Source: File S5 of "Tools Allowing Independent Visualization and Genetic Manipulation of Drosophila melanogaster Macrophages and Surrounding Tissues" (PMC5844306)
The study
The authors make fly lines in which the srpHemo promoter drives three copies of the red fluorescent protein mCherry directly, without GAL4, to mark plasmatocytes (fly macrophages), and check where and when the label appears from embryo to adult.

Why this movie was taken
It belongs to the description of the label in living larvae, including cells other than plasmatocytes. The text cites it for pericardial cells, described as large oval cells (about 50 µm) in pairs, in a repeating pattern along the dorsal vessel (the tubular heart). The larva is most likely srpHemo-3xmCherry (cytoplasmic label), probably third instar and probably filmed through a stereomicroscope after brief anaesthesia; the movie's own caption gives none of this. Single grey-scale panel; bright is presumably mCherry. The thin line beside the bright cells is not identified. 152 frames; the printed clock runs from 0 to 15100 msec, so about 0.1 s per frame. Scale bar present, length not stated.

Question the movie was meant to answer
How are the labelled cells along the dorsal vessel arranged, and what do they do, if anything, over about 15 s?

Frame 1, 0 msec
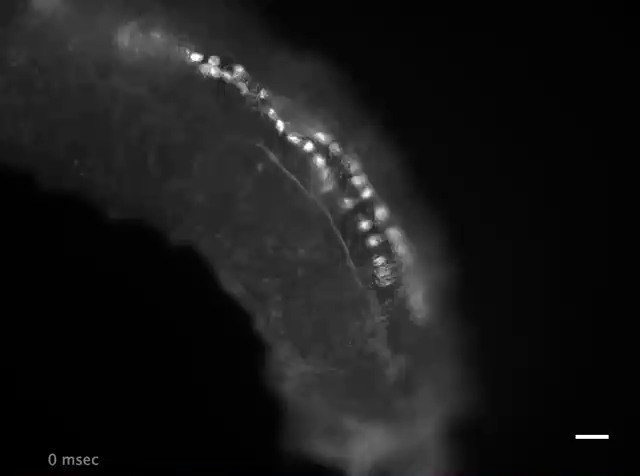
The larval heart, the dorsal vessel, is a muscular tube under the dorsal midline that pumps haemolymph toward the head. Work in other preparations shows that it has a wide, contractile posterior heart with valved inlets (ostia) and a narrower anterior aorta. Pericardial cells flank it: these nephrocytes do not contract, but take up proteins and waste from passing haemolymph by endocytosis. Because they are tethered beside the tube, a heartbeat should tug on them, so mCherry in these cells could report motion of a heart muscle that is itself not evidently labelled.

Here the srpHemo reporter marks a chain of large, rounded to oval cells, far more conspicuous than any scattered plasmatocytes. Their size and placement fit pericardial cells. Along one half of the chain they form two rows facing each other across a dark gap, where the unlabelled vessel probably runs; along the other half the rows crowd together. The wider stretch may be the posterior heart and the narrower one the aorta, although the larva's curvature and tilt could also bring the rows together in projection. Brightness differs between cells, partly through focus. The thin line alongside remains unidentified. A single frame cannot show whether the heart is contracting or relaxed.

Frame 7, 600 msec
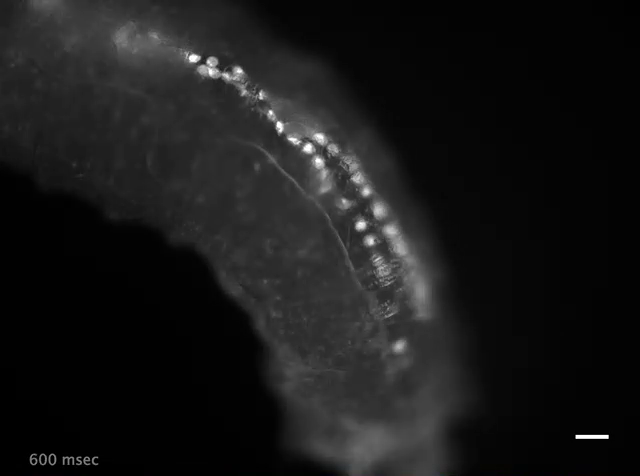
The pericardial cells are being carried passively, most likely by the beating heart to which they are tethered. In the wide stretch the two rows stand closest at the start, part by 200 msec, close again by 400 and part once more by 600. The swing is about a third of a cell's width, and the row nearer the thin line makes most of it, as expected if the unlabelled tube between the rows narrows and refills. One return in about 0.4 s fits the few beats per second known for larval hearts.

A cell beyond the wider end of the chain appears at 200 msec, fades by 400 msec and returns at 500–600 msec. New mCherry takes minutes to mature, so this cell is probably moving in and out of focus. The crowded end meanwhile slips along the vessel away from the wide stretch after 400 msec, a slower movement that the beat alone would not explain. The streaks nearby may be motion or compression effects, so they are not evidence of muscle fibres.

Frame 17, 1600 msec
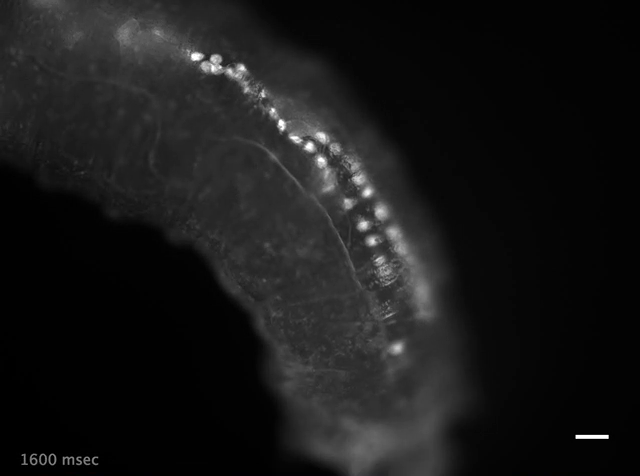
The heart is probably beating rhythmically, and the pericardial cells tethered to it report the rhythm. In the wide stretch, the row nearer the thin line moves toward its partner at 800 msec, away at 900, closer at 1100–1200, away at 1300 and close again at 1500, while the opposite row moves less. The narrowings are 300–400 msec apart, close to three beats per second. This repetition makes cyclic narrowing and refilling of the unlabelled tube more likely than one body twitch. Hearts of two control lines in dissected larvae beat at about 159 and 189 per minute (PMC4758921), so the pace is ordinary.

The cell beyond the wide end dims at 900 and 1200 msec and is bright by 1400, so it does not leave focus at every beat.

A slower movement is superimposed: by 1600 msec the crowded end has moved toward the wide stretch and outward by about a third of a cell's width, and another curved, thin structure has become clearer deeper in the body. Body-wall or gut movement could cause this. The cells keep their order, so none is migrating.

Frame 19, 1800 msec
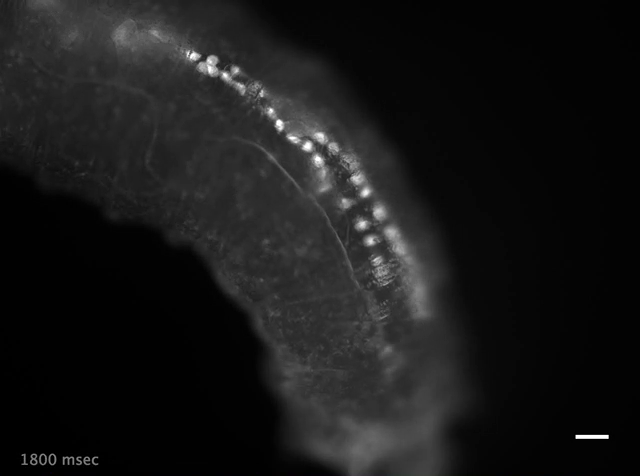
The pericardial cells pass through most of another beat while a slower displacement carries the whole region. In the wide stretch, the row nearer the thin line stands well apart from its partner at 1700 msec and is already closing by 1800, so the unlabelled tube probably refills and then begins to narrow. The last close approach was at 1500 msec, which keeps the beat near three per second.

The cell beyond the wide end dims by 1700 msec and more by 1800. Its fadings so far, near 400, 900, 1200 and 1800 msec, are 300–600 msec apart, so it follows the beat only loosely. Rapid, repeated fading still fits passive movement out of focus better than changing mCherry content.

By 1800 msec the crowded end has slipped back along the vessel, away from the wide stretch. The thin line, the deeper structure and the larva's edge opposite the vessel all move the same way by about half to two-thirds as much. Movement of the larva's body, probably through its wall muscles, explains this better than a pull on the vessel alone; the cells keep their order.

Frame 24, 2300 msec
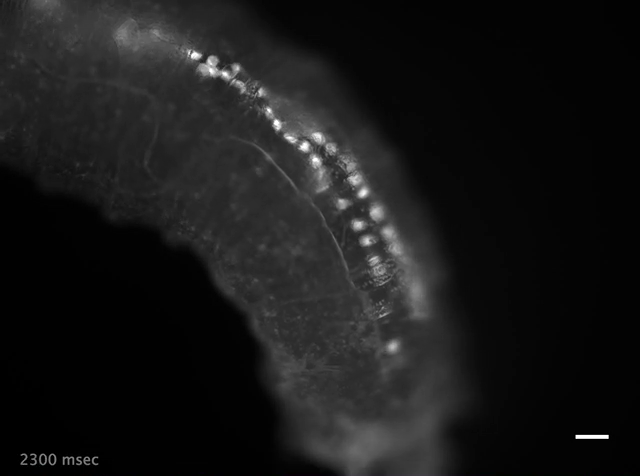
The heart probably keeps its pace without pausing. In the wide stretch, the two rows of pericardial cells are close at 1900 msec, apart by 2000–2100, close at 2200 and parting again by 2300. The row nearer the thin line makes most of the movement, and the close positions are about 300 msec apart, so the unlabelled tube probably narrows and refills as before.

The cell beyond the wide end is back by 1900 msec and stays visible through 2300, dimming at most slightly near 2000. It stays bright through the narrowing at 2200, so its visibility cannot be used to count beats; a slower displacement has probably brought it nearer the focal plane.

That slower displacement is clear. By 2300 msec both rows, the thin line and the larva's edge opposite the vessel have all moved about a third of a cell's width the same way, toward the belly side, while the outermost cells of the crowded end move little. The body is therefore shifting as a whole around its front part. A fine strand seems to leave the thin line toward the nearer row, which would suit a tracheal branch, though this is a guess.

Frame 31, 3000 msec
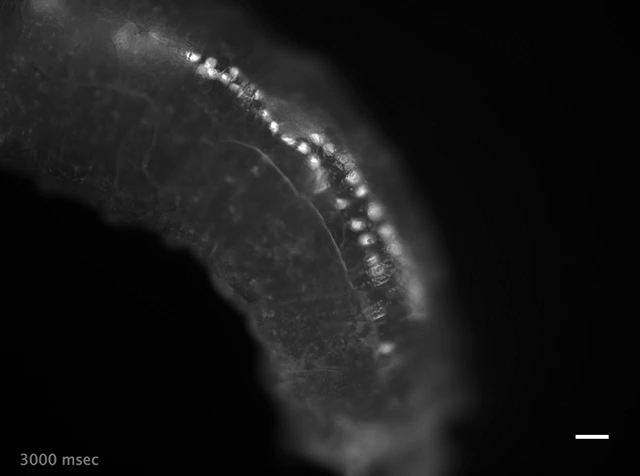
The heart probably beats on at about three per second. In the wide stretch, the rows of pericardial cells stand widely apart at 2400 msec, close in by 2500–2600, part widely at 2700 and close again by 2900, with the row nearer the thin line moving most. The swing is about a third of a cell's width, so the unlabelled tube's changes in width remain readable.

The cell beyond the wide end shifts toward the thin line's side by 2600 msec, is almost lost at 2700–2800 and is back at 2900. It fades here as the rows part and returns as they close, and it passes through the narrowing near 2500–2600 without fading. Its focus therefore depends on more than the beat.

Between 2900 and 3000 msec the whole region steps farther toward the belly side: both rows, the middle of the chain, the thin line and the larva's edge move together, and the curved structure deeper in the body fades. A body movement that shifts and tilts the tissue would explain both. The nephrocytes keep their order, consistent with passive transport.

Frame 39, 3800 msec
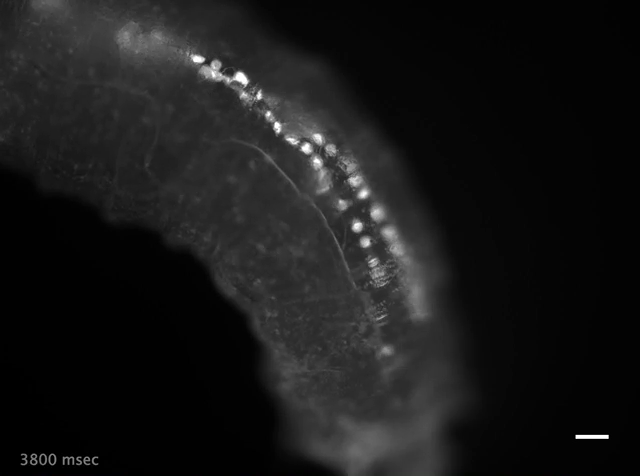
The heart probably keeps beating near three per second. In the wide stretch, the pericardial cells nearer the thin line stand far from their partners at 3100 msec, close in by 3300, part at 3400–3500, close at 3600 and part again by 3800, so the unlabelled tube probably narrows twice, about 300 msec apart. The cell beyond the wide end dims at 3200–3300 msec, is bright by 3400–3500 and dims slightly at 3700–3800, when the rows are parting; it is not a beat counter.

The other clear change is a slow recoil. From about 3200 msec, the nephrocytes of the crowded end slide toward the wide stretch by almost half a cell's width, still advancing at 3800, more than the wide stretch or the thin line. The larva's edge opposite the vessel moves the same way, so body-wall muscle is probably relaxing or pulling the other way. One crowded-end cell brightens strongly from about 3500 msec as it slides, too quickly for new mCherry, so it is probably tilting into focus.

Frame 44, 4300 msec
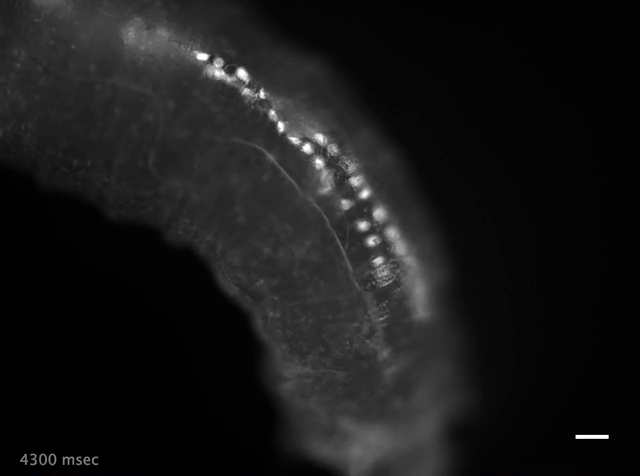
The heart probably completes two more narrowings, about 300 msec apart. In the wide stretch, the pericardial cells nearer the thin line move toward their partners by 4000 msec, draw back partly at 4100–4200, then close in fully by 4300, while the opposite row moves less. A contracting unlabelled tube, refilling briefly between beats, fits this better than a single slow approach.

The cell beyond the wide end is lost at 3900 msec and faint at 4000, returns brightly at 4100–4200 and nearly vanishes at 4300. Here it fades near both narrowings and returns between them, although at 2700–2800 msec it faded as the rows parted, so its fading cannot be assigned to contraction.

The crowded end keeps moving, now turning outward as well as sliding toward the wide stretch; by 4300 msec it has gone nearly another half cell's width. The thin line and the larva's edge opposite the vessel shift the same way by about half as much. Body movement is probably carrying the whole region; the cells keep their order.

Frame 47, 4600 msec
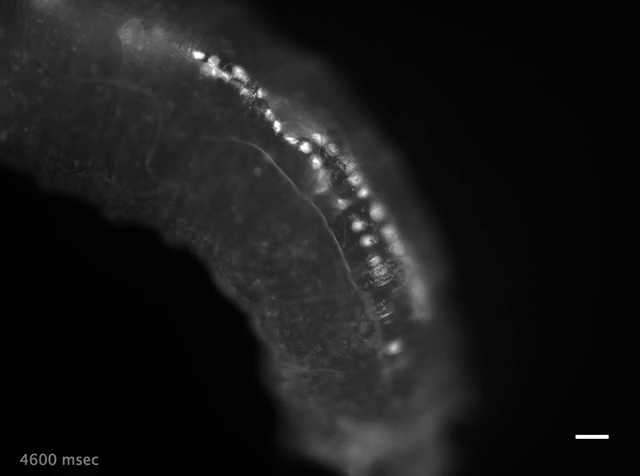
The heart probably relaxes after the narrowing at 4300 msec and lets its tethered pericardial cells spread. In the wide stretch, the row nearer the thin line draws away from its partner by 4400 msec and stands farthest at 4500; by 4600 the gap is slightly smaller again. The opposite row shifts less, so the unlabelled tube probably refills within about 200 msec. The cell beyond the wide end stays nearly lost at 4400 msec, then returns at 4500 and is bright at 4600, so in this beat it reappears as the rows separate.

A sudden body movement overlaps with the beat. Between 4300 and 4400 msec both rows, the thin line and the larva's edge opposite the vessel all step back toward the belly side. The crowded end moves most, undoing in one step much of its recent slide and outward turn. Because everything shifts together, a jerk of the body, probably from its wall muscles, explains this better than the beat tugging along the vessel. It may also have helped to bring the end cell back into focus.

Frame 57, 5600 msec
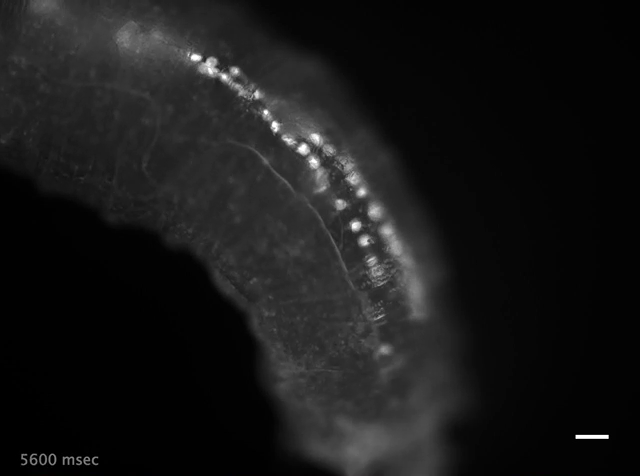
The heart probably beats three times at an unchanged pace. In the wide stretch, the rows of pericardial cells are close at 4700, 5000–5100 and 5400 msec and stand apart at 4900, 5200 and 5600, so the unlabelled tube narrows about every 350 msec. The row nearer the thin line does most of the moving, and its cells look more compact when they are apart, which suggests that each beat also lifts them slightly through focus.

The cell beyond the wide end swings toward the thin line's side as it dims, is lost from 4900 to 5100 msec, is back and bright by 5200, dips at 5300, and dims again by 5600. It spends one long absence across more than half a beat, so the slower spacing of its losses does not show a slower heart.

By 5600 msec the rows, crowded end, thin line and the larva's edge have all shifted toward the belly side. Body-wall movement probably carries and tilts the whole region.

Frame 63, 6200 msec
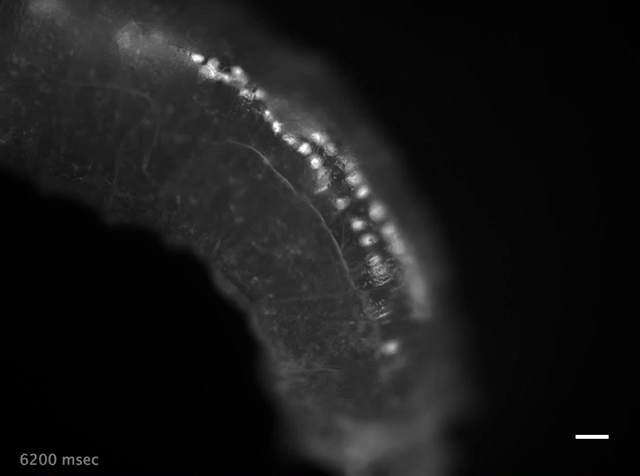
The heart probably narrows twice more, 300 msec apart, holding near three beats per second. In the wide stretch, the pericardial cells nearer the thin line close on their partners by 5800 msec, stand apart at 5900, close again at 6100 and begin to part by 6200. They look broader and softer when close and more compact when apart, as at 5600 and 5900, so each beat probably shifts them in depth as well as sideways.

The cell beyond the wide end is nearly lost at 5700 msec, is back by 5800, when the rows are close, and stays bright through 6200 despite the narrowing at 6100. It loses focus at only some beats, so the roughly 600 msec between its losses is not the heart's interval.

Both rows and the thin line end slightly farther toward the back, undoing part of the earlier drift. Because they move together, the body around the vessel is probably easing back. The cells keep their order, still as passive passengers.

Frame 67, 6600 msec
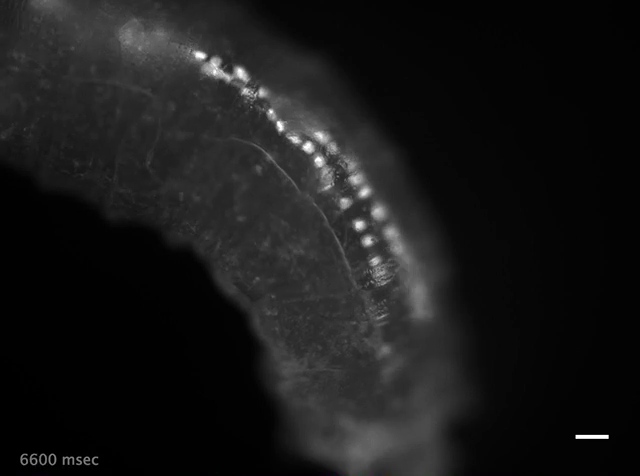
The heart probably completes another beat, narrowing at 6500 msec and refilling by 6600. In the wide stretch, the pericardial cells nearer the thin line stand apart from their partners at 6300, close in by 6500 and draw away again by 6600, when they also sharpen. Their sharpening with each parting suggests that the beat moves them in depth as well as sideways.

The cell beyond the wide end, bright at 6200 msec, is only about half as bright from 6300 to 6500 and fades further by 6600. It stays dim through a parting, a narrowing and another parting, so a slower displacement probably holds it at the edge of focus.

After 6500 msec the whole region steps away from the belly side: rows, crowded end, thin line and the larva's edge opposite the vessel move together, by up to a quarter of a cell's width in a tenth of a second. Such a shared step suggests a body-wall movement, not a change in the tube.

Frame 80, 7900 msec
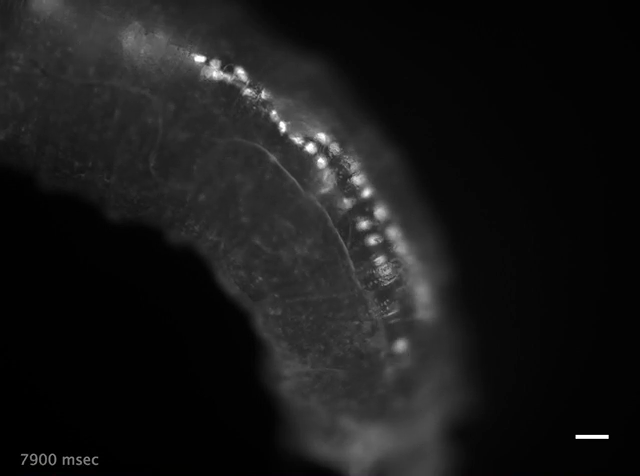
The heart probably beats through about three and a half further cycles, with the row of pericardial cells nearer the thin line moving most. The rows are close at 6800–6900 msec, apart at 7000, close at 7200, apart at 7400, close at 7600, apart at 7800 and close again by 7900. The narrowings come about every 350 msec, and the opposite row hardly follows, so a changing width of the unlabelled tube is more likely than sideways carriage of the whole vessel.

The cell beyond the wide end is nearly lost at 6700–6800 msec, bright at 7000, dim at 7200 and bright from 7300 to 7700. It fades strongly again at 7800, when the rows are apart, and is back by 7900, now farther from the thin line's side, as they close. It therefore fades with the rows close at 7200 and with them apart at 7800, so its focus cannot mark contraction.

Between 6600 and 6700 msec the region completes its step away from the belly side, the thin line and larva's edge moving with the cells, and then drifts little.

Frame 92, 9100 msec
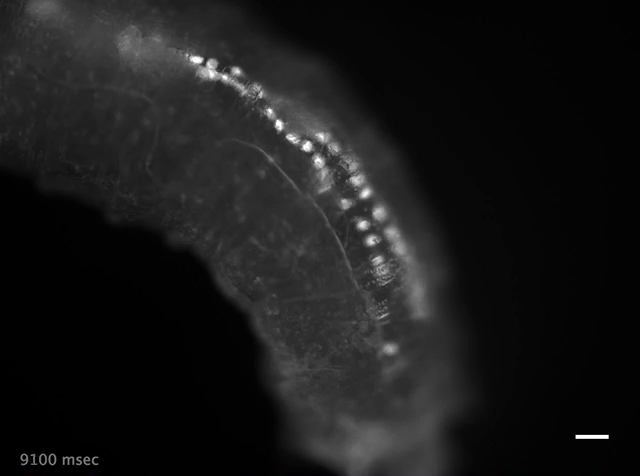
The heart probably completes three more narrowings at 300–400 msec intervals, again close to three beats per second. In the wide stretch, the pericardial cells nearer the thin line stand apart from their partners at 8100–8200, 8500 and 8900 msec and close to them at 8300, 8700 and 9100, while the opposite row hardly moves until the last step. The unlabelled tube therefore probably narrows and refills between them.

The cell beyond the wide end stays bright for most of this run, dimming only partly at 8700 msec. It still swings toward the thin line's side each time the rows close, and back as they part. Over these beats its position follows the rows better than its brightness does, as expected of a tethered cell that is staying near focus.

After 8700 msec, mostly by 9100, the crowded end slides along the vessel away from the wide stretch. The thin line and the larva's edge shift too, and the deeper structure moves away from the vessel by about a third of a cell's width. Body movement is therefore a likelier cause than the heartbeat.

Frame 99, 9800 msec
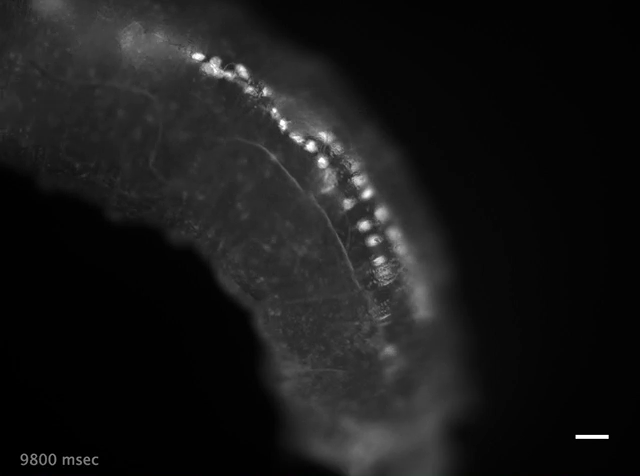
The heart probably narrows twice more, 300 msec apart, keeping a pace near three beats per second. In the wide stretch, the pericardial cells nearer the thin line draw away from their partners by 9300 msec, close in at 9400, stand apart again at 9600 and are close at 9700–9800. The opposite row moves less, so the unlabelled tube changing width still fits better than the whole vessel being carried sideways.

The cell beyond the wide end falls out of step: still bright at 9400 when the rows are close, it is dim at 9500–9600 as they part and bright at 9700 when they close. Tilting, or a contraction reaching it at a different time, could explain this.

After 9400 msec the crowded-end nephrocytes move outward and sharpen, the thin line and the larva's edge shift with them, and the deeper structure returns toward the vessel. This undoes the preceding body movement, so wall muscle is probably relaxing and letting the region recoil.

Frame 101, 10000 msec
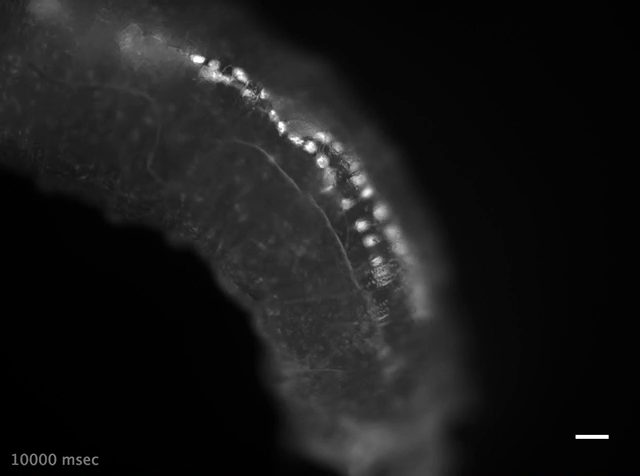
The heart probably relaxes and refills here, letting the pericardial cells nearer the thin line spread from their partners. In the wide stretch, this row has moved back toward the line by 9900 msec and is still apart at 10000, while the opposite row barely follows. The unlabelled tube therefore probably widens within about 200 msec of its narrowing at 9700–9800, and the rows stand apart about 300 msec after they last did so.

The cell beyond the wide end swings toward the thin line's side and is already nearly lost at 9900 msec, remaining so at 10000. As at 9500–9600 it is dim while the rows are apart, opposite to its dimming at 8700. Slow tilting might have changed which part of the beat hides it, or contraction might reach it at a different time.

The crowded-end nephrocytes and the thin line shift back toward the belly side together, mostly after 9900, undoing some of their recent outward movement. Body movement probably carries both.

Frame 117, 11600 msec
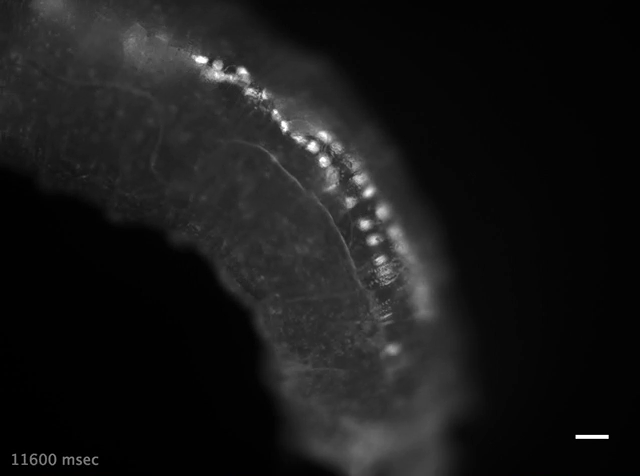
The heart probably beats four or five more times, still about every 350 msec. In the wide stretch, the pericardial cells nearer the thin line lie close to their partners at 10400–10500, 10800, 11100–11200 and 11500 msec and stand apart at 10300, 10600, 11000 and 11300–11400, after a weaker approach near 10100. By 11600 they are parting again. The opposite row follows less, so the unlabelled tube is probably narrowing and refilling at an unchanged pace.

The cell beyond the wide end is nearly lost at 10000–10100 msec, bright by 10500, nearly lost again at 10700, bright at 10800 and somewhat dim at 11100. It is lost or bright with the rows either apart or close, so it still cannot mark contraction.

The crowded end slides away from the wide stretch by about 10600 msec and then recoils, in sudden steps at 10800 and 11600. Both rows and the thin line share these steps, so movement of the larva's body is probably responsible.

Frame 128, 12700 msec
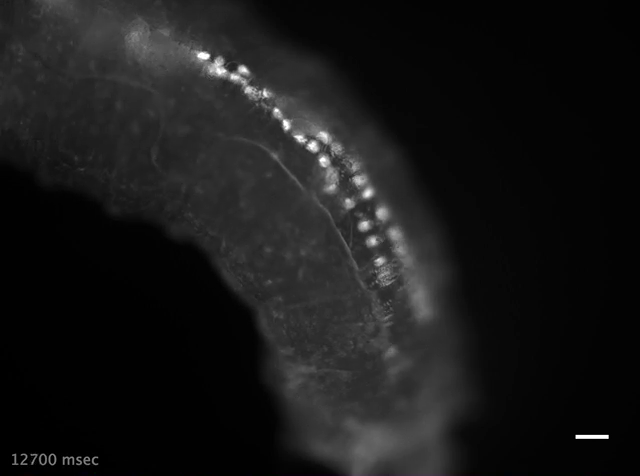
The heart probably beats three more times at the same pace while a strong body movement passes through the larva. In the wide stretch, the rows of pericardial cells stand apart at 11700, 12100 and 12400 msec and are close at 11900, 12300 and 12600, so the unlabelled tube narrows every 300–400 msec. The cell beyond the wide end fades at 11700 msec, is bright again from 11800 to 12000, dims a little at 12100–12200, is bright at 12300–12500 and fades at 12700.

The crowded-end nephrocytes ease away from the wide stretch until about 12200 msec, then slide back past their starting place by 12700. In the same half second the larva's edge opposite the vessel moves inward by about half a cell's width, and the deeper structure is carried toward the vessel. This makes contraction of the body wall a better-supported cause than before, though muscle itself is not visible.

By 12700 the deeper structure and part of the thin line have faded, as slight tilting would cause, probably deepening the end cell's last fading too.

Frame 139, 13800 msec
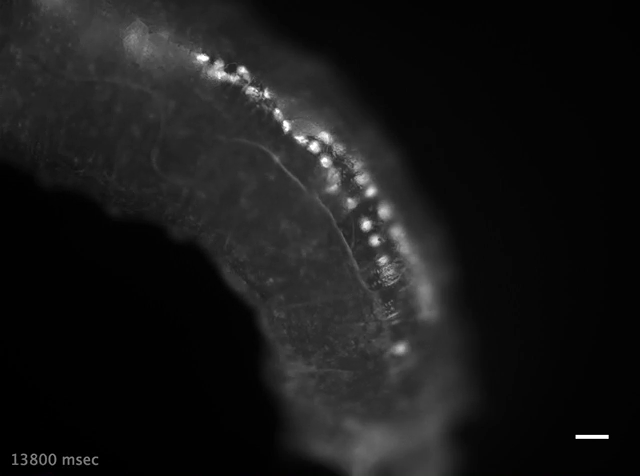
The heart probably beats three more times, and the pericardial cells of the wide stretch again show it. The rows are apart at 12800 msec, at their closest at 13000, close again at 13300 and 13700, and apart near 13500 and 13800. The narrowings are 300–400 msec apart, so the pace is unchanged. Between 12900 and 13400 the rows stay closer together on average than before, which could be a less filled tube or a tilted view.

The cell beyond the wide end, dim at 12700 msec, is bright from 12800 to 13300, dims at 13400 and slightly at 13600, and is bright by 13700–13800. It misses most narrowings, so its longer intervals do not show an irregular heart.

By 13800 msec both rows, the crowded end and the thin line have shifted together toward the back, mostly after 13600, and the larva's edge opposite the vessel has moved farther inward. The body as a whole is being displaced, probably by its wall muscles. All cells keep their order.

